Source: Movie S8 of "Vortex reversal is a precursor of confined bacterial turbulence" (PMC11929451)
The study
The authors confine dense suspensions of swimming Bacillus subtilis (strain 1085) in 30 µm deep cylindrical PDMS wells of many radii, and ask how well size affects collective motion, using experiments, simulations and theory.

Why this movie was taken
It shows the measured flow in one well from the larger part of the radius range. The grayscale image is the microscope view (10× objective) of the unlabelled suspension. Arrows are local velocities from particle image velocimetry, coloured by the sign of local vorticity: yellow positive (counterclockwise), green negative (clockwise). Single panel. Recordings were made at 50 frames per second for 150 s; playback is 4× real time, with no printed clock. Scale bar 20 µm.

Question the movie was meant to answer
How is the collective flow organised in a well of this size, and does it stay the same or change over time?

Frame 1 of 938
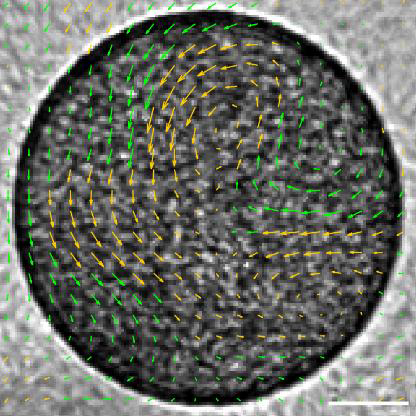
The system is a crowd of *Bacillus subtilis*, rod-shaped cells packed densely into a shallow cylindrical well. Each cell bundles its rotating flagella behind its body and pushes fluid backward as it swims. In dense suspensions, collisions and the flows cells generate are known to align neighbours, so groups move together in swirls much larger than one cell. The curved wall turns swimmers along itself. In other experiments, small wells hold one steady vortex, while unconfined suspensions form short-lived, turbulent swirls. This movie asks what happens in a larger well, and whether the pattern lasts.

At the start, the cells do not share one well-centred vortex. The strongest swirl is counterclockwise, with its core displaced from the centre. Its outer stream runs along one flank and then crosses toward the far side. From the opposite wall, a jet of cells drives inward; a weaker counterclockwise shear zone lies on one side of it and a small clockwise swirl on the other. The well is thus probably wide enough for several swirls to compete. Clockwise vorticity along the fast flank need not mean reversed swimming: the stream there keeps its direction but slows toward the wall. One frame cannot show whether this arrangement is stable.

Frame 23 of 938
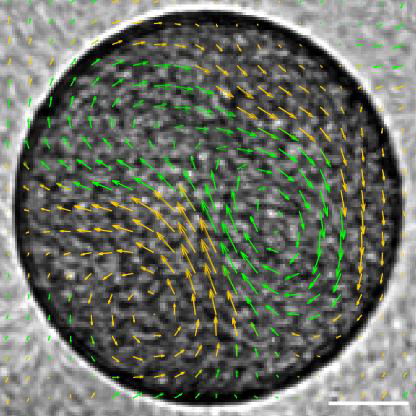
The swimmers have abandoned the initial arrangement and reorganised into a pair of counter-rotating swirls, which is itself already deforming. The cells first form a jet across the middle, with opposite circulation on its two sides, and within about a second the jet axis swings by roughly a quarter turn. The two swirls feed the same jet, and their return streams follow opposite walls, so they can coexist without opposing each other where they meet.

The pair does not stay balanced. The clockwise swirl strengthens and the jet straightens again, then bends and breaks up. At about 2.8 s this leaves four alternating swirls, two clockwise and two counterclockwise, around the well. The two clockwise swirls then join across the middle. Now the jet veers toward the opposite flank, the counterclockwise swirl is confined near the wall, and clockwise circulation stretches across the well around two cores. Dense pusher-type swimmers are known to amplify bends in their alignment, which probably destabilises the jet here. All this took about 3.5 s, so this well clearly does not hold one steady vortex.

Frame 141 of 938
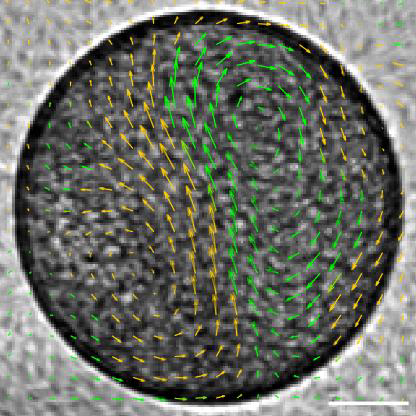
The swimmers alternate among four alternating swirls, a counter-rotating pair and one vortex that fills most of the well, and the single vortex changes handedness. The earlier pair first re-forms with its jet running in the same sense, then gives way to four swirls. From about 4.5 to 8.4 s the two clockwise swirls join across the middle, then the two counterclockwise ones, then the clockwise ones again, each lasting a second or so.

A clockwise vortex wins, drifts off-centre, and loses the well to a counterclockwise one within about 0.6 s. That vortex splits into two cores on opposite flanks, and at about 14 s a clockwise swirl grows between them. Pairs and a strong clockwise vortex follow. Now a jet crosses wall to wall, feeding an elongated clockwise swirl on one side and a weaker counterclockwise return on the other.

All this takes about 19 s. Because both senses appear, the fixed handedness of the flagella evidently does not dictate the rotation. The first reversal suggests that a drifting vortex leaves room for an opposite swirl; the second suggests that a splitting vortex lets one in through its middle. Bending of the aligned cells probably drives both.

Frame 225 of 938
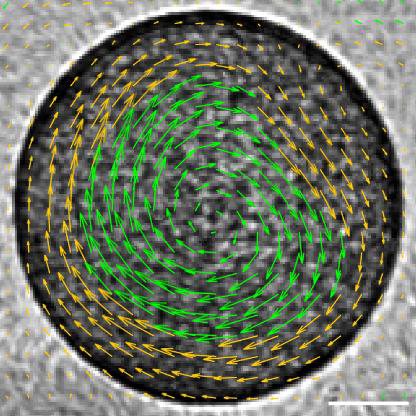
The swimmers reverse handedness twice more, then settle into their most orderly state in this interval: one clockwise vortex, nearly centred and filling the well. The jet-fed pair first gives way to a broad counterclockwise vortex. Within about a second this splits into two counterclockwise cores on opposite flanks, a clockwise swirl grows between them, and four alternating swirls briefly share the well. The clockwise cells then join through the middle, so the reversal works from the inside out.

Clockwise circulation then prevails for about 9 s, apart from a balanced pair and weak flow near 28 s. It sits off-centre beside sluggish cells, stretches along a jet, and splits into two cores with an inward stream between them. The two cores join across the centre within about a second and tighten into one fast vortex; since both turn the same way, their streams do not oppose each other along the wall.

Cells at the rim still circulate clockwise; the opposite vorticity there reflects slowing toward the wall, probably from wall drag, not a counter-rotating layer. The wall can thus organise the whole crowd, but earlier single vortices here did not last.

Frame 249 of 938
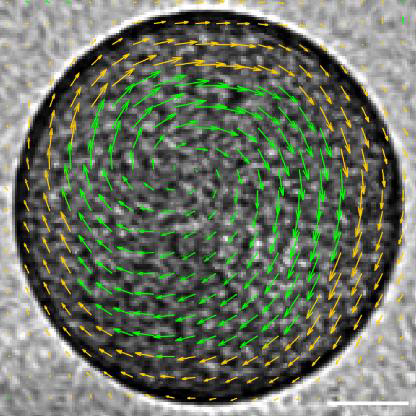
The swimmers keep one well-filling clockwise vortex for a further 3.8 s or so, but they do not hold it still. Its quiet core, near the centre at first, shifts up to roughly 20 µm off-centre toward one wall, swings to the opposite side within about 1.3 s, then moves back. As it wanders, the circulation stretches and turns sharp corners; midway the core becomes broad, slow and elongated, then compact again. The flow ends with its faster stream on one flank and more sluggish cells on the side away from the core.

Cells along the rim continue clockwise almost all the way round, and no opposite swirl gains a foothold. This qualifies the earlier suggestion that drift lets an opposite swirl take over: here the core strays and no reversal follows. Probably bending of the aligned cells keeps pushing the vortex out of shape while the curved wall redirects the streams into one loop. Net clockwise circulation has now lasted about 11 s without a break, yet its unsteadiness suggests a long-lived state rather than a fixed one.

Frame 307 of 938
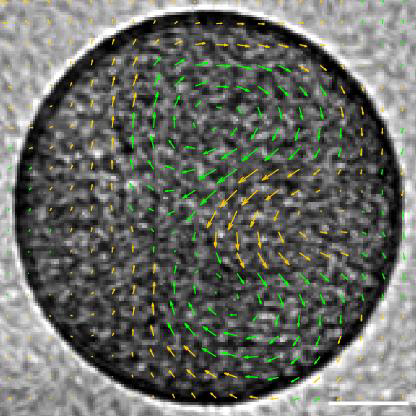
The swimmers lose their single vortex, form a counter-rotating pair, and then break it into four weaker swirls. Within about 1.6 s the clockwise core shifts further off-centre and a jet crosses the middle. A counterclockwise swirl appears beyond it, where cells had been sluggish. This supports the idea that drift makes room for an opposite swirl.

The pair lasts roughly 6 s while its jet swings from across the well toward the adjacent wall, so paired swirls can persist even as they turn. The clockwise partner is usually stronger, but near 44.5 s the counterclockwise one spreads over more than half the well and dominates for about a second before losing ground again. In the last 1.6 s or so the shared jet is lost. The clockwise swirl divides into two, set against opposite walls, with a stream bent back in a hairpin between them on one flank and weak counterclockwise flow on the other.

Bending of aligned cells probably destroyed the jet. Where the four swirls meet, misaligned neighbours push against one another, which would explain the slower flow. Some motion may also have turned out of the imaged plane.

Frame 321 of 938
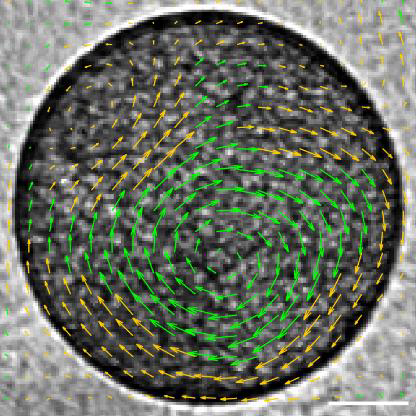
The swimmers recover from the disordered state and return to one dominant clockwise vortex within about 2.2 s. One of the two clockwise swirls fades while the other survives. Within a second of the breakup, the cells have formed a fast jet between it and a new counterclockwise swirl. This quick return of speed shows that the cells had not lost their motility; the earlier slowing fits misaligned neighbours opposing each other, or motion out of the imaged plane.

The new pair is brief. Its jet swings, the counterclockwise swirl weakens, and the clockwise stream, bent sharply at first, closes into a broad loop following much of the wall. The clockwise core lies roughly 12 µm off-centre, leaving slow cells and a faint trace of its rival on the opposite side. The stronger swirl probably wins by realigning its rival's cells into its own stream, since opposite rotations cannot simply merge. A pair can thus be a passage back to the same handedness as well as to reversal.

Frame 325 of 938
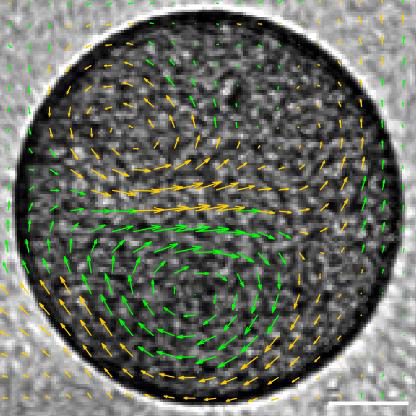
The swimmers lose their single clockwise vortex again and return to a counter-rotating pair. In the first 0.3 s or so, the vortex is already deforming: its outer stream pushes outward into the sector of slow cells, turns sharply near the wall and heads back inward. Its core ends roughly 22 µm off-centre, up from about 15 µm. A straight jet now crosses the well and splits near the far wall. One branch feeds the confined clockwise swirl; the other climbs the wall, where cells had been moving the opposite way. A weaker counterclockwise swirl occupies the former sluggish side.

The outward buckle fits a bending instability of aligned cells, and the off-centre core again precedes an opposite swirl, so the clockwise swirl's recent win was only temporary. The final switch takes about 0.3 s at most. At the 50–60 µm/s reported elsewhere for dense *B. subtilis* (PMC6203773), cells would cover less than 20 µm in that time, well short of the well's width. The new jet therefore probably forms by cells turning where they are, or by flow at another depth entering the imaged plane, rather than by cells crossing the well.

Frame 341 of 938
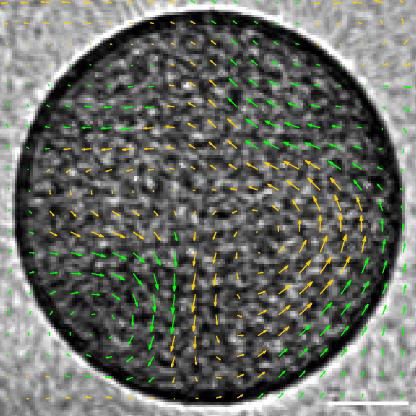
The swimmers hand dominance to the counterclockwise swirl, for longer than in its brief earlier lead, and then partly lose order. Within about 0.5 s the jet keeps crossing toward the same wall but tilts into the formerly weak partner. That swirl grows fast and broad, while the clockwise one flattens against the opposite wall. Over the next 1.3 s or so both swirls slow and the jet fades, leaving some of the weakest flow of the recording: a faint, stretched counterclockwise circulation with a stream slanting through its interior.

By the end, about 2.6 s in all, speed has partly recovered. Most cells follow a distorted counterclockwise loop, but its inflow bends sharply toward the wall and splits there, feeding a small clockwise curl in the adjacent sector. Here the newcomer does win, so a pair can lead to reversal or back again. The jet's tilt probably decided which swirl drew in more aligned cells; bending then probably broke up that alignment before a stable vortex could form.

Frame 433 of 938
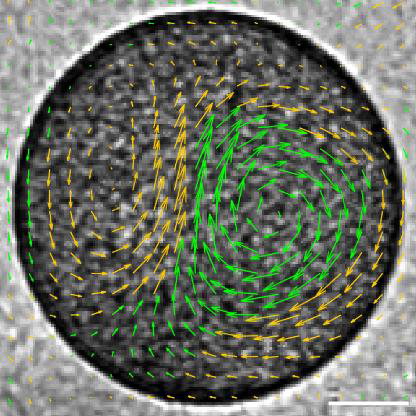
The swimmers pass repeatedly through four alternating swirls before they drive their strongest counter-rotating pair of this interval. Over nearly 15 s, the distorted counterclockwise loop breaks into four weak swirls, and the two clockwise ones join across the middle into an off-centre vortex. Four swirls return about 2 s later, and this time a compact counterclockwise vortex grows from them, near one flank, then fades to weak flow. Near 62 s four swirls form once more. The clockwise cells gather across the middle for about half a second, then give way to a counterclockwise vortex fed by a fast stream along the wall.

That advantage is lost within the next 2.4 s: flow slows through most of the well, and a clockwise swirl appears between two counterclockwise ones, on the flank the vortex had held. It grows into a fast, compact vortex about 18 µm off-centre, sharing a straight jet with a weaker counterclockwise partner. The rapid recovery again points to lost alignment, not lost motility. Four swirls thus act as a crossroads: whichever like-turning partners join first set the new handedness. Bending probably scrambles the orientations between times.

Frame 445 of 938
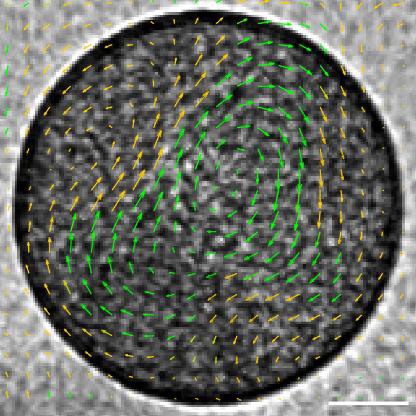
The clockwise swirl briefly takes over from its partner, but the swimmers do not settle into a steady vortex. Within about 0.6 s the shared jet tilts and its base sweeps into the counterclockwise side, where cells along the adjoining wall now move the opposite way. The partner fades, probably because the incoming stream realigned or displaced its cells.

Over the next 0.6 s or so the winner is itself pushed against the wall. Its core lies about 24 µm off-centre, the loop flattens, and cells in the opposite half barely advance together. A stream then bends into this quiet sector and turns back in a hairpin, with a weak counterclockwise swirl beside it. The hairpin makes a second clockwise core, and by the end the two cores share a slower, elongated clockwise loop stretched across the well. This repeats the outward buckle seen earlier and fits a bending instability acting where neighbouring cells share little alignment. The buckle appears within about 0.3 s, which suggests that cells turn in place as much as they advance.

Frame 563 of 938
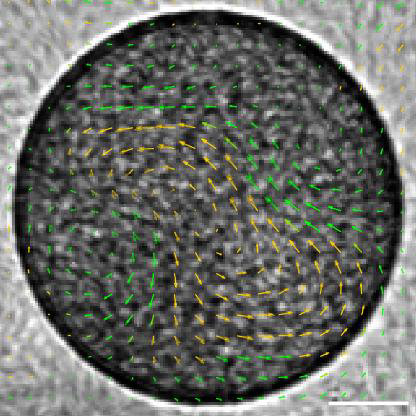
The swimmers repeatedly lose and regain order, mostly returning to clockwise circulation, and end by reversing it. Over about 19 s, the slowed clockwise loop first regains speed and shares a very fast jet with a counterclockwise partner at about 74.5 s. Within 1.5 s that pair collapses into the weakest flow of the recording. Weak swirls of both senses follow, settle into four alternating ones near 78–79 s, and produce a compact clockwise vortex.

An elongated counterclockwise swirl leads for about a second near 81 s. A pair with a fast jet replaces it, and the clockwise member stretches across the well, splits into two cores and weakens. Near 89 s a counterclockwise swirl grows across the middle and wins within about 1.5 s. The final view shows a counterclockwise loop with its core roughly 10 µm off-centre. Its inflow leaves one wall and bends across the well, but the circuit barely closes on the far side, where a weak clockwise curl and sluggish cells remain.

Ordering and slowing thus alternate within seconds. Probably each fast jet bends and scrambles alignment, while surviving swirl fragments often reseed the old handedness, though not always.

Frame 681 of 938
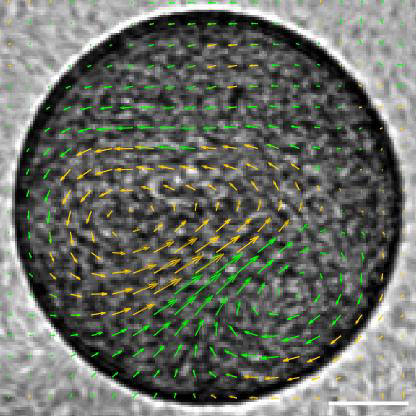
The swimmers reverse handedness by way of two like-turning swirls that join, lose order, and then rebuild a pair, over about 19 s. The weak counterclockwise loop first strengthens into a fast, elongated vortex filling the well. Within 2 s it is stretched into separate cores and confined to one side, and a clockwise swirl grows in the vacated half, sharing a jet with it. Near 98 s flow is weaker and the clockwise circulation has two cores, next to a counterclockwise swirl on the far flank. The two cores join across the middle at about 100.5 s and become a well-filling clockwise loop, which persists for about 3 s.

A stream heading broadly the same way lies on one flank, then across the middle, then on the opposite flank. If it is the same stream, the rotation reversed because the stream crossed the well, so cells need not stop and turn around.

A pair forms near 104.7 s and collapses within about a second to weak, fragmentary flow. By the end a fast jet feeds a large counterclockwise swirl and a smaller clockwise one near the wall. Bending probably both displaces the jets and scrambles alignment. Neither handedness is retained.

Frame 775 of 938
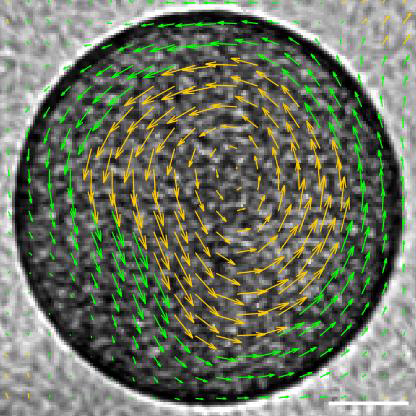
The swimmers now keep net counterclockwise circulation for about 15 s, ending in one fast vortex that nearly fills the well, but two clockwise rivals come close to ending it. With the long clockwise spell earlier, this shows that either handedness can persist, further evidence against a fixed bias from the flagella.

The pair first divides: two counterclockwise swirls face a clockwise one, then join into a broad vortex within about a second. A clockwise rival then appears beside it and by about 113.7 s is the most compact and strongest swirl in the well, wrapped by counterclockwise streams. It shares a jet with its neighbour but is gone about 2 s later, when the survivor is compact and off-centre beside sluggish cells. The survivor spreads into a bent, two-lobed loop, and a second clockwise swirl on the same flank grows strong near 122.6 s and is also displaced, within about a second. At the end the core lies roughly 8 µm off-centre, and cells circulate along most of the rim, slowing in one sector.

Probably bending keeps opening room for rivals, while the counterclockwise streams, joined along the wall, realign the rivals' cells. Earlier vortices broke up, so this looks long-lived rather than permanent.

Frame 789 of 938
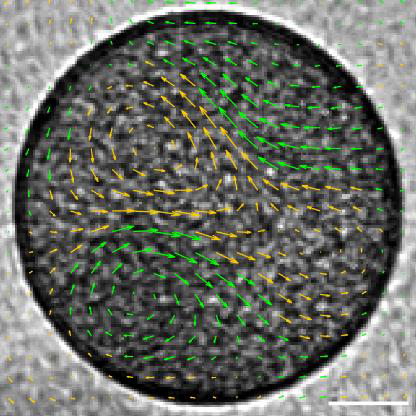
The swimmers lose the well-filling counterclockwise vortex within about 2.2 s. It stays fast at first, then its circulation withdraws from one side, leaving sluggish cells there. A straight stream cuts across the well between the flattened vortex and that quiet region, where a weak clockwise swirl appears. The vortex then shrinks to a compact loop as cells along an adjoining flank slow too.

In the last 0.3 s or so, cells move inward from the slowed flank and the loop is crushed toward the opposite side, its core about 20 µm off-centre. The crossing stream now divides: some cells turn back with the inflow, while others veer toward the far wall beside a broader clockwise swirl. The well thus begins to hold four alternating swirls, with the fast counterclockwise remnant and the clockwise swirl the strongest.

Slow sectors thus precede both the new swirl and the inflow. Probably bending lets poorly aligned cells escape the loop and form competing streams. Counterclockwise circulation survives only in part, so this is fragmentation, not yet reversal.

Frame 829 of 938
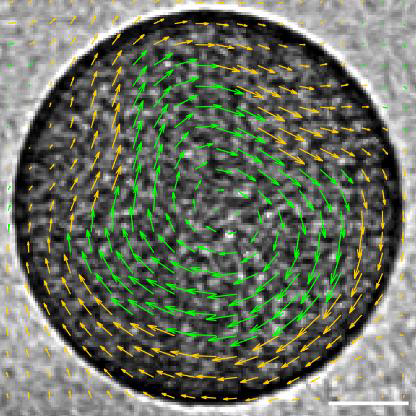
The swimmers complete the reversal that fragmentation had begun, and within about 6.4 s they build a fast clockwise vortex that fills most of the well. For the first half second or so four alternating swirls share the well, two counterclockwise ones on opposite flanks and clockwise flow between them. The clockwise cells then take the middle: after about 1.6 s a stream bends sharply along the far flank, feeding them, while one counterclockwise swirl still turns beside them. A second later that rival is a fading remnant, and the clockwise loop is nearly central.

The winner then slows and stretches to one side, leaving sluggish cells opposite. At about 4.2 s four swirls return: the clockwise circulation is pinched between two counterclockwise flank swirls into two cores. The core near one wall strengthens as the other fades, and the surviving circulation spreads until its core lies within about 5 µm of the centre.

This repeats the earlier recovery from two like-turning cores. Probably bending pinches the loop, but streams that share a handedness are easily rejoined along the wall. A dented flank and slower rim sectors suggest the new vortex is still deforming.

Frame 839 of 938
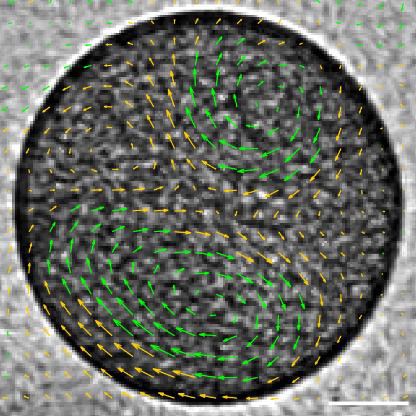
The swimmers lose the clockwise vortex again: within about 1.1 s it splits into two smaller clockwise swirls. For the first 0.5 s or so the cells stay fast while the loop stretches into a long oval with nearly straight, antiparallel flanks, leaving sluggish cells along the dented side. Flow then weakens, and streams turn inward from both flanks, separating the circulation into a larger elongated swirl and a smaller, compact one near the opposite wall.

Where the two swirls face each other, their cells move in opposite directions, so motion nearly cancels between them. A counterclockwise swirl occupies the formerly sluggish sector on one flank and shares a stream with each clockwise neighbour. In the last 0.5 s counterclockwise rotation also builds up toward the other flank, completing an alternating ring of four swirls as the flow slows further.

Probably the straightened streams buckled inward and pinched the loop apart. Earlier like-turning cores were followed by a single vortex, but here neither recovery nor reversal has begun.

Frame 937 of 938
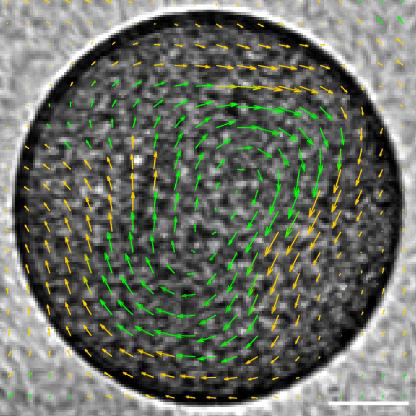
The swimmers rebuild a clockwise vortex, reverse it for about 2 s, then return to clockwise, so over about 16 s the well still settles into no fixed pattern. First the four swirls resolve: the larger clockwise swirl fades while the smaller one, near the opposite wall, strengthens and spreads within about a second. Clockwise flow holds until about 137.5 s, then splits into cores around the flanks. A counterclockwise swirl grows in the centre between them and reverses the net rotation in less than a second.

The counterclockwise swirl moves to one side and feeds a jet that crosses wall to wall, but it loses to a clockwise rival near 140.5 s. A broad clockwise loop returns. It splits into two cores and joins again near 143–144 s, growing into a fast, well-filling vortex.

The vortex then weakens and shifts off-centre, leaving sluggish cells and a faint opposite curl in the vacated sector. It splits once more, with a small counterclockwise patch in its middle, and recovers as an elongated clockwise loop, nearly centred but with slow flanks. At this well size the wall can repeatedly gather the crowd into one vortex, while bending of aligned cells probably keeps pinching it apart.

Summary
Densely packed *Bacillus subtilis* push fluid with their flagella, and collisions and shared flows are known to align neighbours into streams. The curved wall turns these streams into loops. Bending of the aligned cells probably breaks the loops again.

The cells begin with an off-centre counterclockwise swirl and an inward jet (0 s), and form an unstable counter-rotating pair within 3.5 s. Between about 4.5 and 8.4 s four alternating swirls occupy the well, and opposite like-turning swirls join across the middle in turn, first one sense, then the other. Single vortices of either handedness and pairs follow. Net clockwise circulation lasts from about 28.6 to 44 s, including a wandering, well-filling vortex (36–40 s). From 44 to 108 s, pairs, four-swirl patterns, weak flow and brief vortices alternate, with strong pairs at 69 and 74.5 s and the weakest flow at 76 s. Net counterclockwise circulation lasts from about 108 to 127 s, although two clockwise rivals nearly end it. A clockwise vortex replaces it by 132 s and splits by 134 s. Clockwise flow dominates the rest, apart from about 2 s of counterclockwise rotation near 139 s.

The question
In this well, about 49 µm in radius, the cells have no fixed flow pattern. They switch among one vortex filling most of the well, a counter-rotating pair sharing a jet, four alternating swirls, and weaker, fragmented flow. Frames 249 (clockwise) and 775 (counterclockwise) show the vortex state, frame 433 the pair, and frames 35 and 839 the four-swirl state. Four alternating swirls were present in roughly a quarter of the recording. They often acted as the crossroads between handednesses: whichever like-turning swirls joined set the next vortex. One net rotation can last 15–19 s, but never permanently, and the rotation reversed strongly about 15 times in 150 s.

The movie answers clearly that the flow changes, and shows several routes: a drifting vortex leaves room for a rival, or a vortex splits and the opposite sense grows between its parts. By the same measures, the study's slightly smaller well reversed strongly about five times and showed four swirls about a tenth of the time, while a slightly larger well lost its pattern faster. This fits a state between a reversing vortex and turbulence, but rests on one recording per size.

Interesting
1. Four-swirl phases pulsed: like-turning swirls joined through the centre, separated, and the other sense joined next (frames 29–54). Sure of the sequence, less of its regularity, as flow strength peaked irregularly, roughly every 1.4–2.8 s. Test: follow the twofold component of the vorticity over many wells of this size.

2. Sluggish sectors often preceded a rival swirl or inflow (frames 249–325 and 775–789). Moderately sure of the sequence, not of the cause. Test: track the orientations of sparsely labelled cells and ask whether local disorder predicts break-up better than chance.

3. Flow repeatedly weakened and recovered within seconds (frames 307–321 and 467–499). Quick recovery suggests lost alignment rather than lost motility, but motion out of the imaged plane could contribute. Test: compare single-cell speeds with collective speed, imaging several depths.

4. Rim cells followed the main vortex almost all the way round (frames 249 and 775), with no resolved counter-rotating layer. Such layers occur in small *B. subtilis* drops. Here the layer may be absent, or too thin for this velocity map, which blurs across the wall. Low confidence. Test: image the rim at higher magnification, with labelled cells and flow tracers.

